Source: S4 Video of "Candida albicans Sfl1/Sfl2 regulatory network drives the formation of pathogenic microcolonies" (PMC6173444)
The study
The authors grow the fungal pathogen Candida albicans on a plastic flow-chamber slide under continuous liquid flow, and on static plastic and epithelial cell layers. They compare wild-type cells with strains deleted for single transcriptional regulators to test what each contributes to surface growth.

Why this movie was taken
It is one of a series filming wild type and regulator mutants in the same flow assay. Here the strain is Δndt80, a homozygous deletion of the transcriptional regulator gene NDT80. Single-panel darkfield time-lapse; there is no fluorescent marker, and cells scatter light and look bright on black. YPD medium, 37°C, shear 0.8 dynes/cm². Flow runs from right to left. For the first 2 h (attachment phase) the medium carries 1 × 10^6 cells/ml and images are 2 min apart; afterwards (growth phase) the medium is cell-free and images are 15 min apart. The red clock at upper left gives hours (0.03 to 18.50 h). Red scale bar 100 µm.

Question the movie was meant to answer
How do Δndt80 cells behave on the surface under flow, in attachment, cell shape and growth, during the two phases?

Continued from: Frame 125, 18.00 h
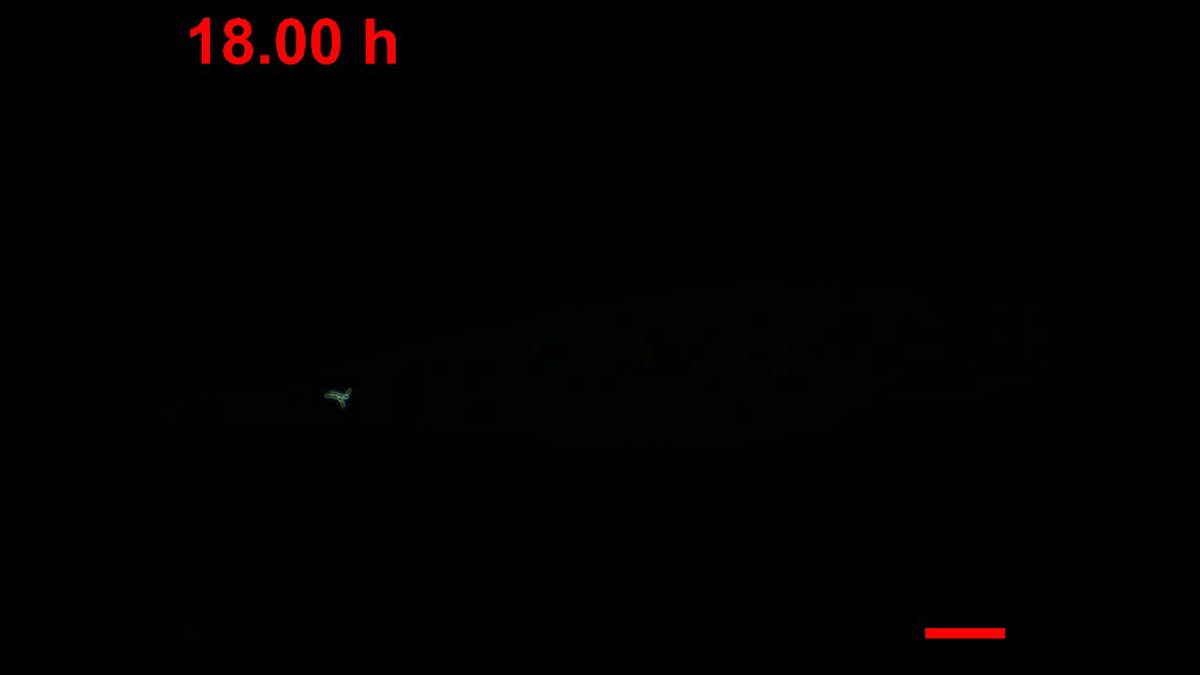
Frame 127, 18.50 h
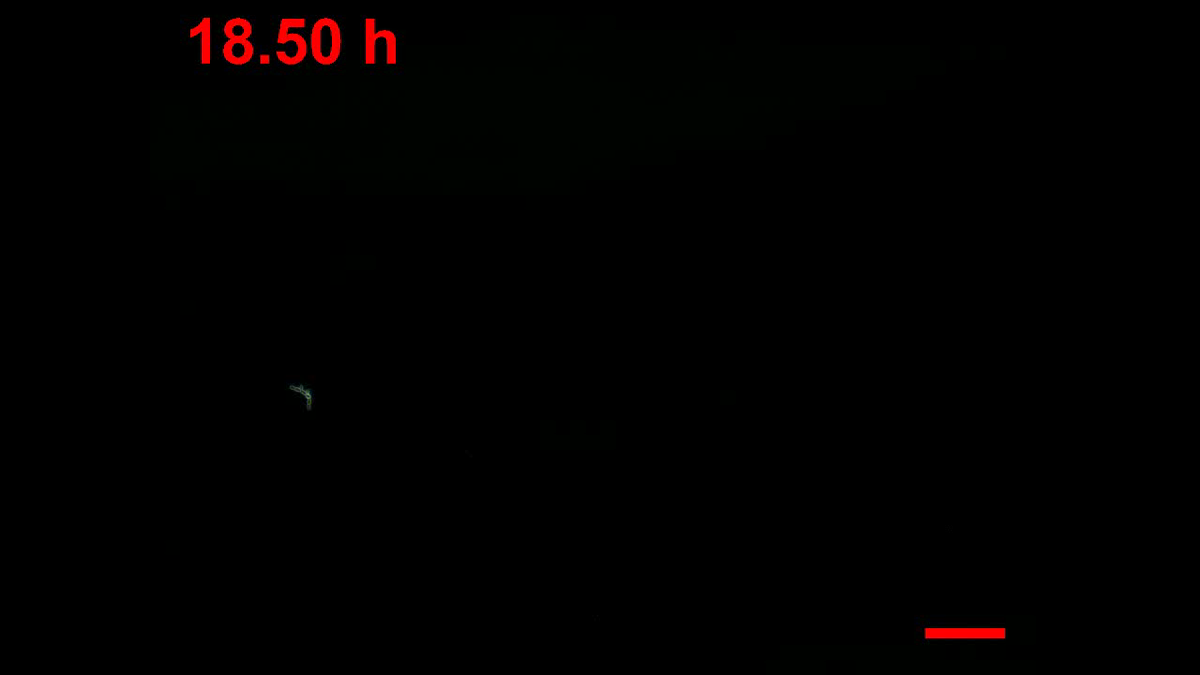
The only Δndt80 group on the plastic has again failed to keep its place. It was still at its site, and slightly larger, at 18.25 h, but by 18.50 h the site is empty and a bent chain of joined cells lies about 45 µm downstream, with a clear gap between the two positions. Pivoting on a fixed anchor could not easily produce that gap. Probably the same cells rolled or let go and were re-caught, their arms unfolding while the cell–cell links held; a second, similar group could also have replaced the first. This would be the third downstream shift of a group that keeps dividing, so cohesion and growth continue while each hold on the plastic lasts no more than an hour or so.

The chain's short, jointed cells suggest daughters that stay attached, with no long hyphae, but its changed shape prevents a growth measurement over this step. The diffuse haze has shifted across the flow, as drifting material would. After more than 16 h in cell-free medium there is still no biofilm: Δndt80 cells attach and grow, but rarely stay.

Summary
Colonisation under flow requires *Candida* cells to make contact, hold through cell-wall adhesins, and multiply faster than shear removes them. Δndt80 cells divide on the plastic but attach sparsely and do not stay. Lasting attachments began near 0.13 h and rose to about 26 sharp bodies at 1.23 h and roughly 35 by 2.00 h. New bodies came from capture, often of pre-formed clumps, while other groups detached, pivoted or were probably re-caught. Residents were already budding during attachment: single yeasts became short chains, and bodies held from 0.57 h had grown by about half in projected area by 2.00 h. Once the feed became cell-free, losses were scarcely replaced: about 17 bodies remained at 3.00 h, four at 4.00 h and none at 4.25 h, although the last survivors were still lengthening. Later settlers were few and brief. One pair settled by 15.25 h, grew to a branched group about 40 µm long while probably slipping downstream in steps, and was gone by 19.50 h; another began budding from 19.50 h and was still there at 20.75 h. Growing groups probably gained drag faster than anchors, but the movie does not measure adhesion force.

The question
Attachment occurs but is sparse and unstable. Cell shape runs from oval yeast, pairs and clumps to jointed, branched chains with elongated segments, perhaps pseudohyphal; no hyphae are evident. In the companion wild-type movie, at the same scale, short germ tubes can be seen by 0.60 h, so their absence here is informative. Other work finds that ndt80Δ cells separate poorly and form short, swollen, elongated cells in place of hyphae (PMC6249646). Growth starts in place from about 1 h but produces no biofilm, with the founders gone by 4.25 h. At 2.00 h wild type has roughly ten times as many bright bodies and about thirty times the covered area, and later forms large filamentous microcolonies. The Δefg1 movie attaches densely and empties only between 6 and 8 h. So Δndt80 appears weak in initial attachment as well as retention, with the caution that this is one movie per strain and clumping lowers the number of particles delivered.

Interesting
1. Neighbouring cells grow unequally. Near the inlet, a single yeast became a chain by 3.00 h while the pair beside it barely changed, and two single yeasts bound from 1.37 and 1.67 h stayed compact until they were lost after 3.00 h. Some may be quiescent or dead. The difference is clear, its cause unknown; viability dye and single-cell tracking would test it.

2. Cell–cell cohesion often outlasts adhesion to plastic. Groups swung or reappeared downstream intact (1.47, 1.90, 2.00 h, and the late group from 15.75 to 19.00 h). Septum or adhesin changes could separate the two. I am fairly sure of the swinging, less of re-capture. Faster imaging, shear ramps, septum staining and restored *NDT80* or chitinase expression would test it.

3. Cells probably persist upstream after the field empties. Streaks at 13.50 and 16.50 h and late settlers that bud suggest shedding from a reservoir, perhaps in tubing or at the inlet. In a closely related set-up the returning medium is filtered to 0.22 µm during the growth phase (PMC6707306), which would argue against recirculated cells. Confidence is fairly good for the settlers, moderate for the streaks, which could be debris. Effluent plating and inlet imaging would test it.

